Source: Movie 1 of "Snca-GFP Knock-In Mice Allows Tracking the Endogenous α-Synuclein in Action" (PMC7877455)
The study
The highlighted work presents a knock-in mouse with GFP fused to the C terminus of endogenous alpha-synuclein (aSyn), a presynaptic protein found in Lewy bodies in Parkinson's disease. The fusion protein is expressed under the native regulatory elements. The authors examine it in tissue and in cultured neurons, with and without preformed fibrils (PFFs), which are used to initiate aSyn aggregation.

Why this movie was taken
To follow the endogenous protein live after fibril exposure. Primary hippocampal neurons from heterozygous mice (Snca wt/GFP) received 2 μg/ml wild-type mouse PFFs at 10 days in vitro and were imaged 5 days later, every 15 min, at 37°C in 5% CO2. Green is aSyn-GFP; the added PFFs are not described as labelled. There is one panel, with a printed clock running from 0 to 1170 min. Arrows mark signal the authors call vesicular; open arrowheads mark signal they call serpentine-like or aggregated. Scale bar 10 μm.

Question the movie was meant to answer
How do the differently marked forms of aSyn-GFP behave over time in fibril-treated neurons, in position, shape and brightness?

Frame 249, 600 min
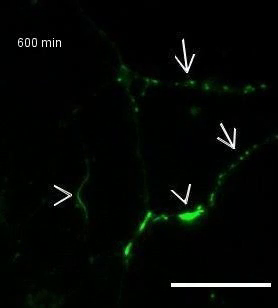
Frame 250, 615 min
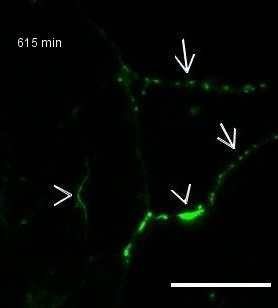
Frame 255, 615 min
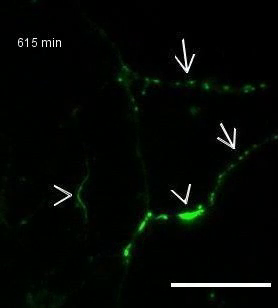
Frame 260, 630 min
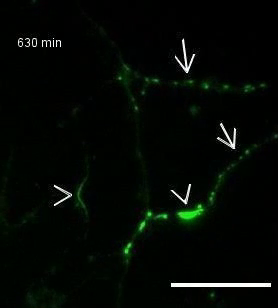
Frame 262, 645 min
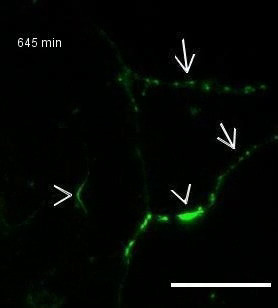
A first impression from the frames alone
Two end-to-end threads become one shorter, brighter strand, as if sliding alongside each other. Seen: at 600 min the two threads form a nearly continuous S. Between 645 and 660 min the outer ends draw in, and by 735-765 min a strand of roughly thread length is clearly brighter, while the upper vesicular row does not brighten to match. Around 690 min its lower end looks open and forked. Inference: shortening with brightening, plus a fork, fits two filaments or bundles overlapping laterally. Lateral pairing of aSyn assemblies in a living axon would be a notable step in bundle formation. Tilt, compaction or loss of one thread remain possible.

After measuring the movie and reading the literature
Two synuclein threads become one brighter strand
In one fibril-treated neuronal culture, two green alpha-synuclein threads lying along one path draw in to little more than the length of one while their combined displayed brightness at first stays the same, as if they had slid alongside each other.

Lateral binding cannot be tested in this movie: there are no z-stacks, no filament-level images, no process marker, no control and no second field. What follows rests on one lasting merger of one pair of threads.

Five days after fibril treatment, two alpha-synuclein threads lie along one faint path. The upper one is a separate mobile object that travels several micrometres towards the lower one during the first four hours. They touch, part, and show a clear gap at 510-555 min. One earlier contact, at 330-405 min, was undone, so touching alone is not joining. Between 630 and 660 min both outer ends draw in. Length falls from about 58 to 39 pixels (5.8 to 3.9 micrometres) and peak brightness rises from 106 to 146, then 200. From 645 min to the end there is one segment in 36 of 36 time points.

The first reader asked whether the total is conserved. At first it is: -513 +/- 708 units, where losing the upper thread would remove about 4,900. The ratio is 0.96-0.97 in all six measurement settings. Later it is not: at 735-810 min the total climbs to 1.11-1.24 times the earlier value with the vesicular row flat. Recruitment, compaction or refocusing must add to any overlap.

Sliding the two unchanged brightness profiles together fits better than rescaling the lower thread in 10 of 12 time points, but in only 40 of 60 resamplings for 645-720 min, and it loses with one set of templates. Left free, the fit keeps about one upper thread's worth of signal (0.95, range 0.71-1.25) at 645-720 min, but asks for 1.44-1.75 at single times after 735 min. Uniform compression fits poorly. Overlap is favoured, not shown.

One part of the observation fails. The 'fork' includes a stationary spot, equally bright hours earlier, and the sharp lower edge coincides with a compression block boundary. Brightness per length is also weak evidence by itself, because the lower thread's peak halved earlier without any merger.

The strand later moves up and down as one object, as a stable pair or a single compacted rod would. The nearest opened paper, the source of the movie, reports serpentine shape and atypical motility but not this event in the passages read; its figures could not be opened. Cryo-tomography of similar inclusions is static. I found no report of live threads joining, after a limited search. I put projected overlap at about 60% and true pairing at about 30%.

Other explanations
1) Upper thread lost or defocused while the lower one brightens (about 15%). For: a 1.35x rescaled lower thread fits nearly as well, and better in 20 of 60 resamplings and 2 of 12 time points. Against: requires a gain that cancels the loss; the totals do not fall.
2) End-to-end joining, then compaction (about 15%). For: near-continuous S at 600 min; peak keeps rising; superposition fails after 735 min. Against: uniform compression fits badly; non-uniform compaction not excluded.
3) Tilt, bending into z or refocusing (about 7%). For: widefield, no z; the lower thread's green peak alone fell from about 110 to about 57 between 120 and 225 min, so brightness per length is not diagnostic. Against: strand stays short on the same path in 36 of 36 later points.
4) Codec or display artefact (about 3%). It accounts for the sharp lower end and perhaps some brightness; the movie-wide dimming at about 825-840 min is separate. It does not account for 12 consecutive changed time points with a flat upper row.
5) Two neurites overlying each other: cannot be excluded; it would give overlap without pairing.

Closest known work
Nearest: PMC7470929 (Caputo 2020, passages opened). Same movie; states serpentine shape and atypical motility. Left as new: two threads approaching, shortening and brightening into one strand, with measured totals.
PMC7877455 (opened, whole): same movie; loose remark on integration into a larger accumulation.
PMC8046968 (opened in part): cryo-ET of seeded neuronal GFP-aSyn inclusions; fibrils criss-cross organelles and grow from seeds; frozen snapshots, no thread merger in the passages read.
PMC7456087 (opened in part): A53T SynGFP mice; no thread dynamics in the passages found.
PMC12808593 (opened in part): live imaging of added labelled fibrils at cell level.
PMC7060668 (from memory; could not be opened): a lead only.

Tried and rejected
Fork as two filament ends: rejected, stationary punctum. Green channel alone: replaced by luma. Simple loss of one thread: disfavoured by totals. Uniform compression: poor fit. Twofold intensity: not found in 645-720 min. Plain superposition for 735-810 min: fails, extra signal needed. Templates from 285-315 min favour overlap over the rescaled lower thread for all three windows, but the free fit for 645-675 min then puts the upper thread at a different shift (7 px), so positions are not unique. Earlier unstacking of the lower thread (195-240 min): total unstable, not claimed. All ten literature searches used; the searches were limited.

